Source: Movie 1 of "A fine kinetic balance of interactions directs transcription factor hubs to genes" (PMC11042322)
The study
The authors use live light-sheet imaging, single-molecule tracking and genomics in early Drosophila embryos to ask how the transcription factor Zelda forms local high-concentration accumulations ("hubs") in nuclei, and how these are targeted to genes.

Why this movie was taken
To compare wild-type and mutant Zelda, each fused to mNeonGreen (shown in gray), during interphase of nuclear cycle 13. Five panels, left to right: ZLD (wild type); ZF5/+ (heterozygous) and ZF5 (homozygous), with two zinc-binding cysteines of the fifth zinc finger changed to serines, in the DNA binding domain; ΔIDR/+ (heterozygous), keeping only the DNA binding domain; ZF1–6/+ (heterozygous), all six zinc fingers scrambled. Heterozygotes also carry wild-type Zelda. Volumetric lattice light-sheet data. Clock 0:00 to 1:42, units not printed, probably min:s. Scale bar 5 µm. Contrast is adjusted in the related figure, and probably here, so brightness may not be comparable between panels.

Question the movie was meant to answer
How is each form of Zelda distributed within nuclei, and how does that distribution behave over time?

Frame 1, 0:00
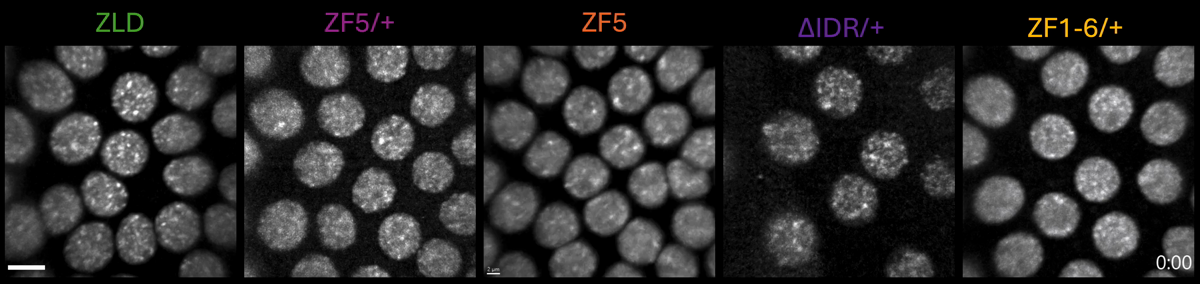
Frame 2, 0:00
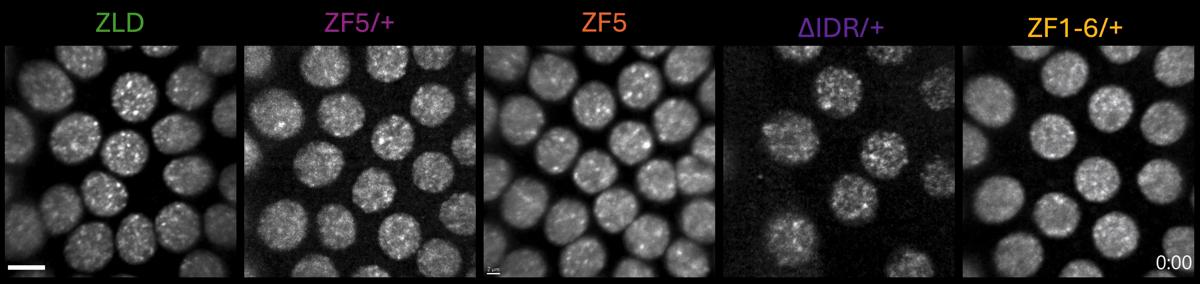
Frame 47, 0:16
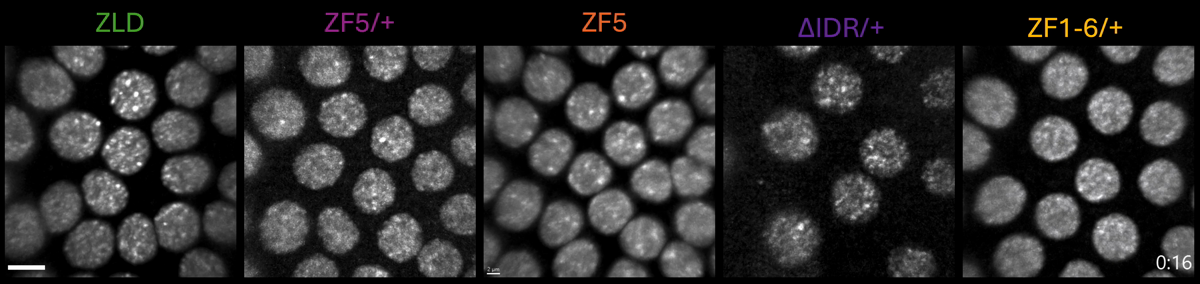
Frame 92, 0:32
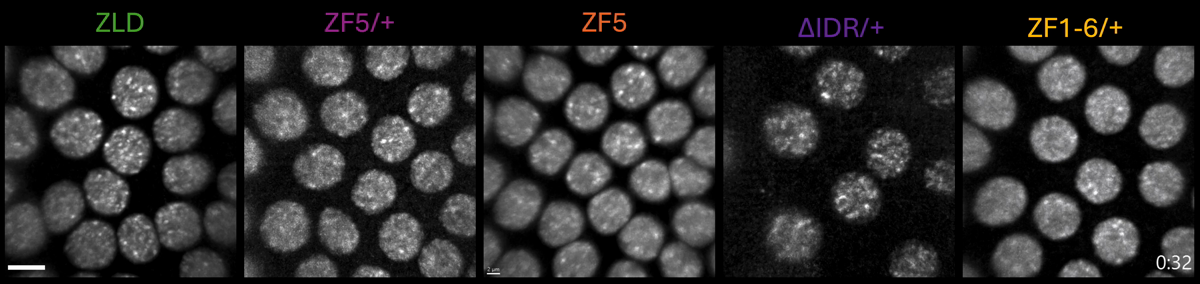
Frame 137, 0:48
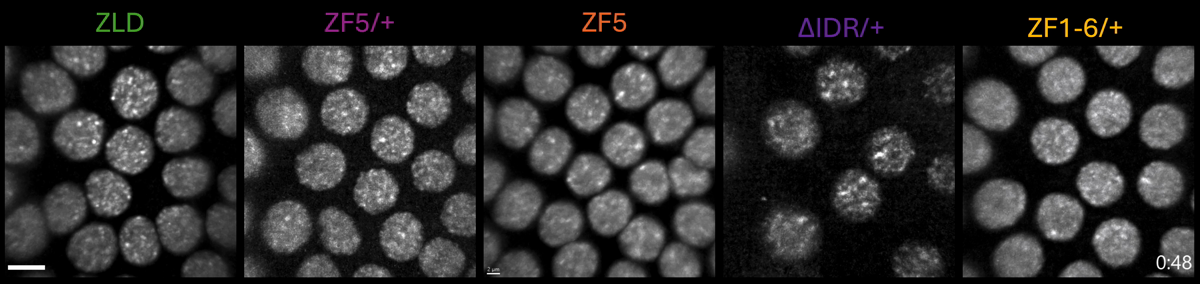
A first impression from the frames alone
Scrambled-finger Zelda repeatedly re-enriches at one edge site in a single nucleus. The notes treat ZF1–6 foci as brief and mostly unanchored, and this site as bright mainly at 0:43. In the close-up, the same edge of this nucleus is enriched at 0:00 (broad patch) and 0:21 (compact spot). It is a streak at 0:37, bright at 0:43, bright again at 1:26 to 1:31 (apparently one held image), and a small bright spot at 1:42. It is weak or absent at 0:54 to 1:20 and at 1:36. A place that empties and refills over the whole movie suggests a positional memory that does not need Zelda's own DNA recognition. Untagged wild-type Zelda, a cofactor or a nuclear body could mark the site and recruit the mutant through its disordered regions. So loss of DNA binding may shorten occupancy without abolishing site choice. Recurrence by chance, or a structure moving through the plane, remains possible.

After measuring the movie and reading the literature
Mutant Zelda stays at one nuclear spot
In one fly-embryo nucleus, a Zelda protein whose DNA-gripping fingers are scrambled stays concentrated near one edge in at least 13 of 15 images over about 100 seconds; its brightness flickers, but on our measures the spot almost never empties, so it looks like an ordinary long-lived Zelda accumulation and not a place that is lost and refilled.

The test that would decide this, 3D tracking with a second marker, cannot be run on this file. What follows concerns one nucleus in one displayed plane or projection, 15 independent images.

Zelda helps to switch on the fly embryo's genome and gathers in accumulations called hubs. Here all six zinc fingers are scrambled, but the embryo also carries untagged normal Zelda. The first reader saw an edge of one nucleus fill, empty and refill, and proposed a positional memory.

The place is real. Five of the 20 displayed steps are repeated images. In 13 of the 15 that remain, the brightest point lies in the same small patch (random 95% limit 6, p=0.0005).

The emptying is mostly not real. The patch exceeds distant positions at the same radius in 13-14 of 15 images, including 0:54 to 1:20, and a count of drop-and-return events gives none by two measures. Some measurements lean the other way. A fixed-point trace is low in 4 of 15 images, a central spot is brighter at 1:10, one window puts the site at the ordinary level at 1:36, and the site flickers more than the rest of its nucleus (CV 0.097 against 0.064). The flicker does not follow texture elsewhere in the nucleus, but local movement through the plane is not excluded.

The nucleus is the strongest of its panel, not a different kind. The persistence test is passed by 5 of 9 scrambled-finger nuclei, 10 of 10 wild-type, 11 of 12 homozygous ZF5, 5 of 10 ZF5/+ and 4 of 5 delta-IDR/+ nuclei. It is passed by 37 of 71 nucleus-windows in Movie 12 and 72 of 146 in Movie 10. About half of the heterozygote nuclei therefore fail it.

The paper already reports the general fact: scrambled-finger Zelda joins hubs when normal Zelda is present, and 49.1% of its cycle-13 hubs are long-lived (Fig. S7). I found no site-by-site recurrence for this mutant. Zebrafish Nanog needs its DNA binding domain to join clusters, whereas yeast Gal4 does not depend on it completely.

I conclude that this is a persistent, flickering hub (about 75%). What holds it there, normal Zelda, a cofactor or a nuclear body, is untested. A true empty-and-refill memory is unlikely (about 6%).

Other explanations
1. True empty/refill at a marked site: about 6%. For: fixed-point lows at 0:11, 0:54, 1:04, 1:36. Against: 0 drop-and-return events in 15 images by two measures; top-ranked through 0:54-1:20.
2. A structure moving through the displayed plane as the sole cause of flicker: about 15%. For: drift, growth and slip, streak at 0:43. Against: no link with texture elsewhere in the nucleus, which tests only whole-nucleus focus. Single-plane display is my inference from the image and from Fig. S2's use of single slices.
3. Chance coincidence or panel-wide bias: under 3%. Against: p=0.0005 and 0 of 3000. This nucleus was picked by the first reader, but p=0.0005 survives correction for 9 nuclei.
4. Histone locus body or other nuclear body: no marker, cannot be tested. Polymerase and Brd4 clusters there form without Zelda. This would be an identity for the persistent site.
5. Display artefact: repeated frames lengthen the bright and dim episodes but do not create the site.

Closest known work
Nearest: PMC11042322 (source, opened): same construct and stage, hub persistence measured in 3D. Left over after it: only the description of one nucleus's site and its flicker.
PMC6307861 (opened, passages): wild-type Zelda hubs are dynamic and short-lived; no finger mutant in the passages read.
PMC10415302 (opened, passages): large polymerase clusters at histone locus bodies form without Zelda; a candidate fixed body, not a Zelda mutant study in the passages read.
PMC12255298 (opened, passages): zebrafish Nanog needs its DNA binding domain even to join existing clusters; opposite tendency, other species.
PMC10287935 (opened, passages): yeast Gal4 clustering does not completely depend on DNA binding, and self-interaction recruits extra Gal4; same idea, other organism.

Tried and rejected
The first polar-map test called nearly every nucleus significant through nuclear shape and neighbours and was replaced by masked maps and a top-peak test. Matching the panel to Movie 12 gave only ambiguous correlations (best 0.46). The first Movie 12 test could be biased by the drawn grid and was repeated with the grid masked. The drop-and-return count in other nuclei has no chance null and occurs equally in wild type, so I make no claim from it. A search for GAGA-factor foci gave nothing closer.

